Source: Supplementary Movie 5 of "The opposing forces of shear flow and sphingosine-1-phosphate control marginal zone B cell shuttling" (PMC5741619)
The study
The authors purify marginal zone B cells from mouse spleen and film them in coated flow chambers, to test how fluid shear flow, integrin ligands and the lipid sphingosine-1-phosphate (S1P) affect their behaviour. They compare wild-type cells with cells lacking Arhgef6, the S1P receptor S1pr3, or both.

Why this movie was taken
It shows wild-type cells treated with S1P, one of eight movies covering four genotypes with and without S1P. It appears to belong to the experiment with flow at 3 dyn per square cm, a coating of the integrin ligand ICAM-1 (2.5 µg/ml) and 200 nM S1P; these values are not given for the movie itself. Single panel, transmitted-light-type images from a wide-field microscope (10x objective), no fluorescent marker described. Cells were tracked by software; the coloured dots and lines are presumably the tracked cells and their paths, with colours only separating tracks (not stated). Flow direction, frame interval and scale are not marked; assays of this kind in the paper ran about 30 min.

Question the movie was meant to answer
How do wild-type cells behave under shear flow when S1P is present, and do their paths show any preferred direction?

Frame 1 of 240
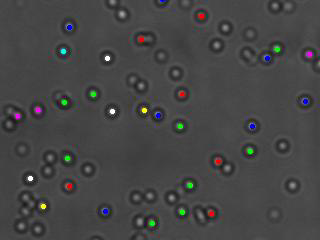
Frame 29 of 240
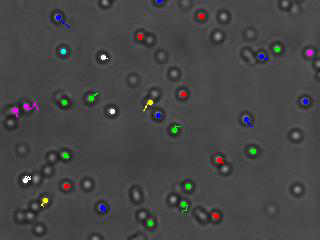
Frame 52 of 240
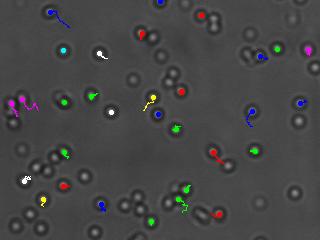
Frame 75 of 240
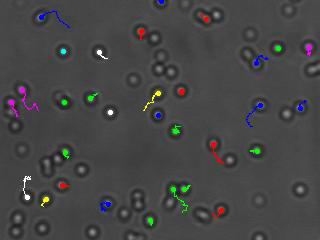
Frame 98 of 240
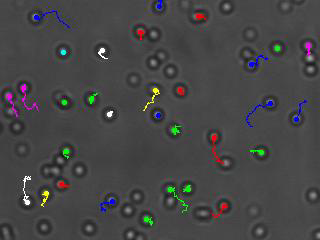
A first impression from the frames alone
The upstream bias is early and transient, then fades while crawling continues. Seen: by frame 52 most clearly moving tracked cells had gained ground toward the top. After about frame 80 headings diverge and the net climb is near zero, yet cells still make runs of one or two diameters up to frame 240. Inference: loss of direction is separated in time from loss of motility. S1P receptors are known to desensitise and internalise with ligand, but that would relieve S1P's effect rather than build it up. A slow downstream change, such as altered LFA-1 or Rac/Cdc42 polarity, or a change in flow, is also possible. A fixed weakening of flow sensing from the start would not predict this time course.

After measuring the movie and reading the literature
Early upstream climb fades, but not cell by cell
In one film of spleen B cells given the lipid S1P, the average climb against the flow shrinks after the first third while the cells keep crawling, but only 14 of 26 moving tracked cells climbed more slowly later, so the fade comes from a few cells with large moves and may be chance.

Marginal zone B cells crawl against flow on ICAM-1, and the source paper shows that S1P weakens this through S1PR3 without slowing the cells. The first reader proposed that in the wild-type plus S1P film direction is present early and lost later.

Three tests that this claim needs cannot be run: a replicate film, a shear record and timed addition of S1P. One that could be run went against it. Among author-marked cells that moved and were seen in both windows, 14 of 26 climbed more slowly after frame 80, as expected by chance (sign p=0.85). Of 15 early climbers, 8 climbed again later. Movers going up were 15 of 21 early and 19 of 26 late.

What is seen is a falling mean. Flow comes from the top in every movie. By frame 52, 13 of 15 displaced marked cells had climbed. Mean climb over all cells fell from about 2 px per 40 frames to near zero by frames 120-200 while speed stayed near 8. Immobile cells did not shift. With all cells the early excess is 1.78 [0.33,3.38] and time shuffles give p=0.0015-0.008; with marked cells it is 1.44 [-0.55,3.63] and most tests miss 0.05. Removing the five largest decliners removes the marked-cell fade; removing five at random does not. Marked cells partly recover at the end.

None of five other films fades significantly. Untreated wild-type cells climb faster later, which makes up much of the contrast. The S1P-treated field differs from the two S1PR3-null fields with all cells but not with marked cells. Arhgef6-null cells, which respond strongly to S1P, show no early climb to lose, which speaks against a general delay.

Cause is untested. Sampling of a constant weak bias in one field is most likely (about 60%), gradual S1P action next (about 22%), then a flow change (about 11%). Early climb no lower than in untreated cells, and S1P arriving in the perfused buffer, keep gradual action open. The paper plots whole-track averages in the figures I viewed, and its Fig. 9 legend predicts the reverse course, with climbing restored once S1PR3 is internalised. An early upstream burst followed by random crawling is published for T cells on endothelium, but not on plain ICAM-1. The statement that a fixed weakening 'would not predict' this pattern is too strong. The existing replicate tracks, analysed in time windows, would settle it.

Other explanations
1. Gradual onset of S1P/S1PR3 action (about 22%). Untested: needs replicate WT+S1P films and S1P added at a known time. For: S1P is in the perfused buffer and cells rest 30 min first so receptors re-sensitise; early climb is not lower than untreated WT (0.94 [-0.76,2.61]), late is (-2.06 [-3.42,-0.85], all cells). Against: no majority of cells slows; marked cells do not differ from S1pr3-null fields; Arhgef6-/- + S1P lacks bias from the start; the paper's model expects the opposite trend (Fig. 9 legend). Integrin and Rac/Cdc42 changes: no measurement here.

2. Fall in flow or local disturbance (about 11%). Untested: no shear log. For: bias depends on flow in Fig. 1c. Against: straight downstream displacements continue (8 before frame 80, 4 in 80-160, 10 after), a weak proxy.

3. Loss of the best climbers, or collisions (about 5%). Known for T cells leaving endothelium. Against: no monolayer, few cells lost, tracks >=160 frames show the same mean fall.

4. Drift, splicing, tracking artefact (about 2%). Immobile cells do not shift. Unmarked tracks are fragmented, which favours small p in the all-cell set.

5. Receptor desensitisation. Predicts recovery of climb, not loss; could at most fit the late rebound in marked cells.

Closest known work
Nearest: PMC6527389 (opened, passages). CD4 T cells on HUVEC climb in an initial 'burst', then crawl randomly, shown as migration index over time; on plain ICAM-1 the index does not change significantly. Same: early climb, later random crawling. Differs: T cells, endothelium, no S1P, partly explained by transmigration.

PMC5741619 (source, opened): same cells, same loss of direction at kept speed; whole-track averages.

PMC10651737 (review, opened, passages): T cells on pure ICAM-1 keep no upstream memory once flow stops.

PMC13741953 (opened, passages): KG-1a upstream migration; no S1P time course seen.

PMC5461100 (search abstract only): aged marginal zone B cells and S1P, not flow.

Left as new, if real: a time course of S1P's effect on upstream crawling in marginal zone B cells.

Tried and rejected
Stage drift, repeated frames and loss of motility rejected. Single-frame transients as a flow probe were uninformative. Frame interval and scale could not be fixed, so units stay in pixels and frames. Tests needed but impossible here: replicate WT+S1P films, shear log, timed S1P addition. Searches 19, 20, 26, 27, 31, 33 and 34 found no report of a time course of S1P's effect on upstream migration; the group's JoVE protocol did not appear.

